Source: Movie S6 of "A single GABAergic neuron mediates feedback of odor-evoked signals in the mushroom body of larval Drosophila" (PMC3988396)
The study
The authors examine inhibitory neurons connected to the mushroom body, a brain center for odor memory, and record calcium signals in live third-instar larvae given odors. The cell filmed is the larval APL, a GABA-containing neuron with branches in the mushroom body calyx (input region) and lobes (output region).

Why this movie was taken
It records the larval APL around a puff of ethyl acetate. NP2631-GAL4 drives the calcium indicator GCaMP3, brighter when calcium rises. Spinning disc confocal, 40x air objective. One panel; the matching figure shows two larval APLs of the same brain, with calyx and lobe branches, but the frames carry no labels, so which spot is which is unsure. Color codes fluorescence intensity; no color key is given. The general protocol is 2 s rest, 2 s odor, 2 s recovery; frame interval, exact odor frames and scale are not given for this file.

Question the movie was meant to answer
Does GCaMP3 fluorescence in the larval APL change around the odor puff, and if so where and when?

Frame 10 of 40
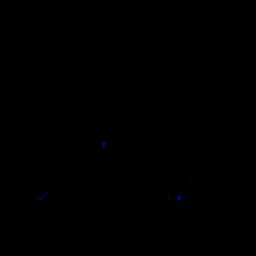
The larval APL is a large inhibitory neuron, one per brain hemisphere, whose branches reach both the calyx and the lobes of the mushroom body. In the calyx, projection neurons pass odor information to Kenyon cells, whose axons carry it to the lobes. In the first-instar wiring diagram, Kenyon cells synapse onto APL in both calyx and lobes, but APL synapses back onto them only in the calyx, so APL could carry lobe activity back to the input region as inhibition (PMC5856778). If ethyl acetate drives this circuit, depolarization should let calcium into APL and GCaMP3 should brighten.

The first faint calcium rise now appears in both APLs at once: weak GCaMP3 groups emerge on either side, where the preceding nine frames showed none, so the resting period is on record. The display shows change rather than total fluorescence. In the unprocessed version of this recording, neurites, resting arbors and far brighter tissue near the midline are all visible before any response, so darkness here means little change, not absent branches or very low calcium. The lone spot between the groups lies in that bright medial tissue and appeared from frame 5, before either arbor, so it is probably not part of the APL response. The odor's position in the sequence is not marked.

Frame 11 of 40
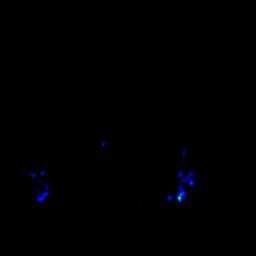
Calcium is climbing steeply in both larval APLs. In each lateral group, the spots that were barely detectable now glow clearly, and GCaMP3 reveals more branches nearby, most strongly in the group that now forms a branching chain. Arbor cannot grow this fast, so these are existing branches filling with calcium, presumably as excitatory input depolarizes APL and voltage-gated channels open. A near-simultaneous rise in both hemispheres fits a shared stimulus such as odor reaching both sides of the head, though spontaneous activity remains possible.

The false-color scale makes the step look more abrupt than it is: in the unprocessed recording the same branches brighten smoothly over about five frames, which also argues against a focus jump or a compression update as the cause.

The lone spot between the groups hardly changes, which argues against a general gain in illumination and suggests it is not part of the responding arbor. The two responding groups lie at the front of the brain, where the lobes are expected, but the calyx has not yet declared itself.

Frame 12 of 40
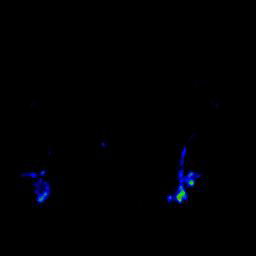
Calcium keeps rising in both larval APLs, so the excitatory drive probably outlasts a single frame step, although GCaMP3's slow binding kinetics also stretch the climb. In the stronger APL, the brightest site enlarges and a second focus on the side branch catches up, while a thin neurite extending away from them becomes continuous. That neurite probably links parts of the arbor and was already there, with its calcium now above the display threshold, though finer compression detail may add to its continuity. The other APL brightens more modestly, its branches forming a ring around a dim core, perhaps neuropil that it surrounds.

The central spot still barely changes. A further rise on both sides weakens a one-time focus or compression jump as the explanation and strengthens a shared stimulus. Very faint signals also appear farther away on both sides; they could be distant APL branches, but are too weak to assign to calyx or lobes.

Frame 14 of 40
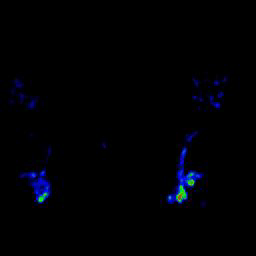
The calcium response now clearly includes a second, distant territory on each side, supporting the idea that those faint signals were APL branches. Scattered GCaMP3 spots emerge there in both hemispheres and brighten over two frame steps, more strongly beside the stronger APL. These are probably calyx branches: each patch lies behind the nearer arbor, as the calyx lies behind the lobes, and its spotty pattern fits a calyx built of about 34 glomeruli (PMC10225628). The nearer, brighter arbors are then lobe branches. The neurite's newly visible far segment bends sideways, and in the unprocessed recording its faint continuation passes the distant patch toward the side of the brain, so it may be a primary neurite heading for a lateral cell body rather than a direct link.

Part of the later appearance is a threshold effect, because the weaker signal becomes visible later. A small real lag probably remains: in the unprocessed recording, distant branches reach half of their own peak about one frame after the lobes on both sides, although the weakest lobe branches lag by part of that.

In the nearer arbors, the stronger APL's hottest site now gains little, so its rise may be slowing, while the other APL's brightest site continues to climb. The central spot does not join the rise.

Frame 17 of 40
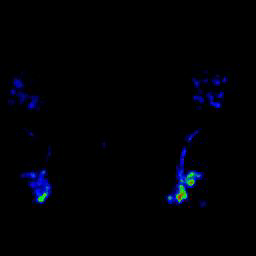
Calcium is now near a plateau in the nearer, probable lobe arbors but still climbing in the distant, probable calyx branches. In the stronger APL, the hottest site holds steady and its side focus gains only slightly, as expected if calcium entry is nearly balanced by buffering and pumping, or if GCaMP3 is approaching its ceiling there. The sustained level suggests that drive continues, though slow indicator decay could also help hold it.

In both hemispheres, distant spots brighten gradually and fill out in place, so existing branches are loading with calcium. The calyx may receive its own input, or depolarization may spread from the lobes; in adults, APL activity can stay fairly local. Low signal could still exaggerate the lag.

The weaker APL now shows a faint neurite segment roughly mirroring the other's far segment, which supports a matching layout, although neither neurite visibly reaches the distant spots. The central spot still does not join the rise.

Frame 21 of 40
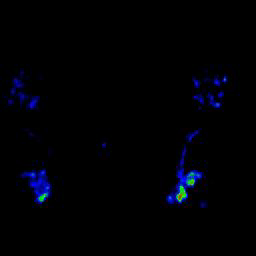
Calcium is starting to fall in the probable lobe branches and neurites, so removal by pumps and buffers now slightly outpaces entry. In the stronger APL, the hottest site shrinks and the side focus loses its peak, both gradually, while the connecting neurite thins; the weaker APL's faint neurite segments nearly vanish. These branches are probably still present, with GCaMP3 dropping below the display threshold. The decline is much slower than the rise, as expected if drive weakens gradually or if calcium clearance and indicator unbinding are slow. Odor ending, receptor adaptation or reduced Kenyon cell input could each explain it.

The probable calyx branches stop climbing as a group and change unevenly: several spots dim or separate, while one at the outer edge of the stronger APL's patch keeps brightening as the lobes fall. The unprocessed recording shows the same late rise at that spot, so its time course differs locally, perhaps through its own input or calcium handling.

The central spot flickers brighter as the arbors dim, but it sits in bright tissue that changes by less than 1% here, so it reports little. That tissue dims far less than the arbors and stays in place, so bleaching or focus drift explains little of the fall.

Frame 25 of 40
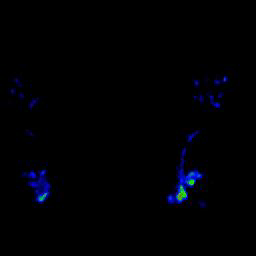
Calcium is now falling in both territories of both APLs, so clearance exceeds entry across the arbor. The probable calyx branches, which changed unevenly before, join the decline: in the weaker APL, spots dim in place, shrink and in one case nearly disappear, while the stronger APL's spots thin but mostly persist. In the probable lobe branches, each hottest site loses some of its peak and the weaker APL's surrounding branches thin, yet both stay well above their early level.

The slow, stepwise fall fits waning excitation plus calcium extrusion and GCaMP3 unbinding. The calyx's weaker signal starts nearer the display threshold, which alone would make it look more depleted. The stronger APL's neurite dims modestly and the weaker APL's faint far segment holds, so dimming is not uniform.

The central spot fades out, but it is a poor check on the APLs: it lies in bright, non-responding tissue, where a slow loss of about 1% is enough to drop it from a display that shows only change. Loss that small, without any sideways shift of the brain, cannot account for the larger falls in the arbors.

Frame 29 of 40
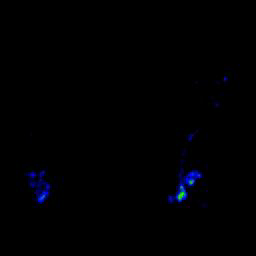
Both APLs are moving back toward rest as calcium clearance continues to exceed entry, with no sign of renewed drive. The probable calyx branches fade step by step: the weaker APL's disappear, and only one or two spots persist in the stronger. The stronger APL's neurite breaks into faint segments as its GCaMP3 nears the display threshold, while the weaker APL's almost vanishes.

The probable lobe branches keep calcium above its early level. The stronger APL's hottest site loses its peak and its side focus shrinks; the weaker APL's brightest site dims, and the ring around its dim core shows again.

The calyx's early loss is partly what a weak signal does at a fixed threshold, but not wholly: in the unprocessed recording, calyx branches of both APLs fall to half of their own peak about three frames before the lobes. Their response is therefore probably briefer, perhaps because local input ends sooner or because thin branches clear calcium faster. In the young larva, APL's synapses onto Kenyon cells lie in the calyx (PMC5856778), so if calcium there tracks GABA release, inhibition may be easing first where it acts. GCaMP3 does not report release.

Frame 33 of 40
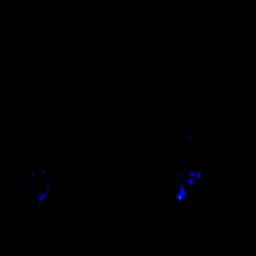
Calcium is heading toward its early level in both APLs, with clearance outpacing any remaining entry even in the probable lobe branches that held on longest. In the stronger APL, the side focus loses its peak first and the hottest site follows, though it still stands well above rest. Its neurite fades from the lobe end and middle, leaving a faint remnant of the far segment, and the last probable calyx spots all but vanish. In the weaker APL, the ring breaks into dim, separate spots around one surviving bright site, as thin branches fall below the display threshold.

Within the lobes, sites drop out roughly from weakest to strongest in both hemispheres, which fits a shared decay from different peak heights better than separate local shutdowns. The calyx, which left earlier, is not fully covered by that single decay.

Bleaching fits poorly, because under steady illumination it should not wait for a plateau and then dim even the strongest sites this much, and non-responding tissue in the unprocessed recording dims only slightly. The brain also stays in place and sharp, so focus drift is unlikely to drive the fall. The whole sequence, a fast rise and a slow return, resembles a transient response to odor, though the puff's timing is still unknown.

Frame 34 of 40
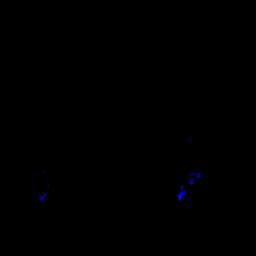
Both APLs take another step toward rest, with calcium clearance still exceeding entry and no renewed drive. In the stronger APL, the hottest probable lobe site loses its remaining peak and the branch rising from it shrinks, while the neighbouring branches dim in place. In the weaker APL, the dim spots of the ring almost disappear, leaving one smaller, fainter site. The stronger APL's neurite remnant is barely detectable.

Sites of different strength dim together in both hemispheres, which continues to favour a shared decay among lobe branches over separate shutdowns. The loss is no larger than in the frame before, so the decline is continuing at its recent pace and nothing suggests that calcium pumps have sped up. The image empties quickly because many branches now lie near the display threshold, where a small further loss removes them from view. The branches themselves are presumably intact and back near their resting calcium.

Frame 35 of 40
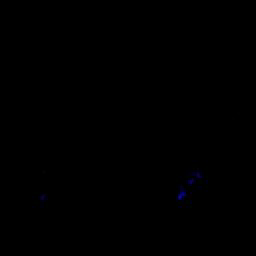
Both APLs are now close to their early, low-calcium state, with clearance still outpacing entry and no sign of renewed excitation. In the stronger APL, the hottest probable lobe site and the two neighbouring foci all dim in place, and the neurite remnant drops below detection. The weaker APL keeps one faint site, with little more than a trace of its ring.

The loss is shared by both hemispheres and is somewhat smaller in total than in the previous step, so it continues one gradual return rather than a second sudden drop. It gives no evidence of faster calcium pumping, and the false-color scale may exaggerate small GCaMP3 losses near its dark end.

The foci keep their arrangement as they fade, so the branches are probably intact with calcium only slightly above rest. The early central spot is absent even with strong brightening, as expected if the non-responding tissue it sits in has slowly dimmed by a few percent. The same slow loss would lower the arbors slightly too, so dimness here cannot be read as an exact return to baseline.

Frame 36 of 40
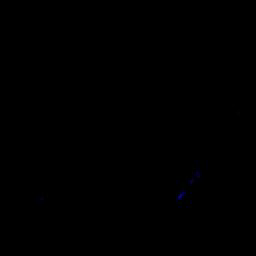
Both APLs have nearly returned to their early low-calcium state, and the little calcium still above the detection limit keeps being cleared without visible re-excitation. In the stronger APL, the three probable lobe foci persist in place, but the upper one shrinks and the short branch rising from the hottest site mostly drops out, while that site's core changes little. The weaker APL's last site becomes barely detectable as recorded.

This step is smaller than the previous two at the strongest site. It is tempting to read that as the calcium decay flattening near rest, but the unprocessed recording falls at a steady pace through this part of the decline, so the flattening is probably made by the display's lower limit, with few sites left above it to lose signal.

The probable calyx territories show no clear recovery; the faint distant trace beside the stronger APL is too weak to count as renewed activity.

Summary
The larval APL is a GABA-containing neuron with branches in the mushroom body calyx and lobes. In the young larva, Kenyon cells excite it in both regions, but it synapses back onto them only in the calyx (PMC5856778). Depolarization should admit calcium and brighten GCaMP3. This false-color movie shows change above rest: the unprocessed version (Movie S5) also contains resting arbors and much brighter, non-responding tissue.

Neither arbor showed signal in frames 1 to 9. Calcium began to rise in both hemispheres at frame 10 and climbed steeply from frame 11, first in the nearer, probable lobe branches. Distant, probable calyx branches were clear by frame 14. The lobes neared a plateau around frame 17, total signal peaked at frame 18, and decline was visible by frame 21. Both territories were falling by frame 25, nearly all calyx signal was gone by frame 33, only faint lobe foci remained at frame 36, and the display was blank from frame 38. The branches kept their arrangement, so calcium changed, rather than anatomy. The fast rise and slow fall fit transient excitation followed by extrusion and slow GCaMP3 unbinding.

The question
Partly answered. GCaMP3 fluorescence clearly rises and falls in both larval APLs: compare frames 9 and 14 for the rise, and 25, 33 and 36 for the return. In the unprocessed recording the strongest lobe sites rise roughly 23 to 31% above rest and the calyx about 14 to 15%, without background correction; connecting neurites brighten too. The near-simultaneous bilateral onset fits an odor response. However, the frames do not mark the puff and no odor-free control is shown, so they cannot establish odor as the cause or give a latency. Region names are inferred from layout. Bleaching and movement are minor: non-responding tissue loses only a few percent and stays in place. The central spot lies in that tissue, appears before the arbors and is probably not part of the response.

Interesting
1. The calyx response seems briefer than the lobe response. Scaled to its own peak in the unprocessed recording, the calyx reaches half its rise about one frame later and falls to half about three frames earlier, in both hemispheres, so a display threshold cannot be the whole reason. Lobe activity feeding back to the calyx could explain a lag, but not the earlier fall; local input or faster clearance in thin branches could explain that. Confidence is moderate, from one trial. Faster volumetric imaging with local block of Kenyon cell input would test it.

2. Probable calyx spots do not all change together: one at the outer edge of the stronger APL's patch still brightens at frame 21, while several others dim, and it peaks late in the unprocessed recording too. This could reflect glomerulus-specific input or local calcium handling. Labelling calyx glomeruli and comparing several odors would test it.

3. A few lobe foci outshine nearby branches (frames 14 and 25), and one APL outshines the other. The foci are brighter at rest and also rise more in proportion, so extra membrane or indicator alone is unlikely to explain them; dense input or clustered calcium channels could. The difference between sides is modest as a proportion of rest, and unequal focus or background remains likely. Repeated trials, refocusing on each side and one-sided odor input would test it.

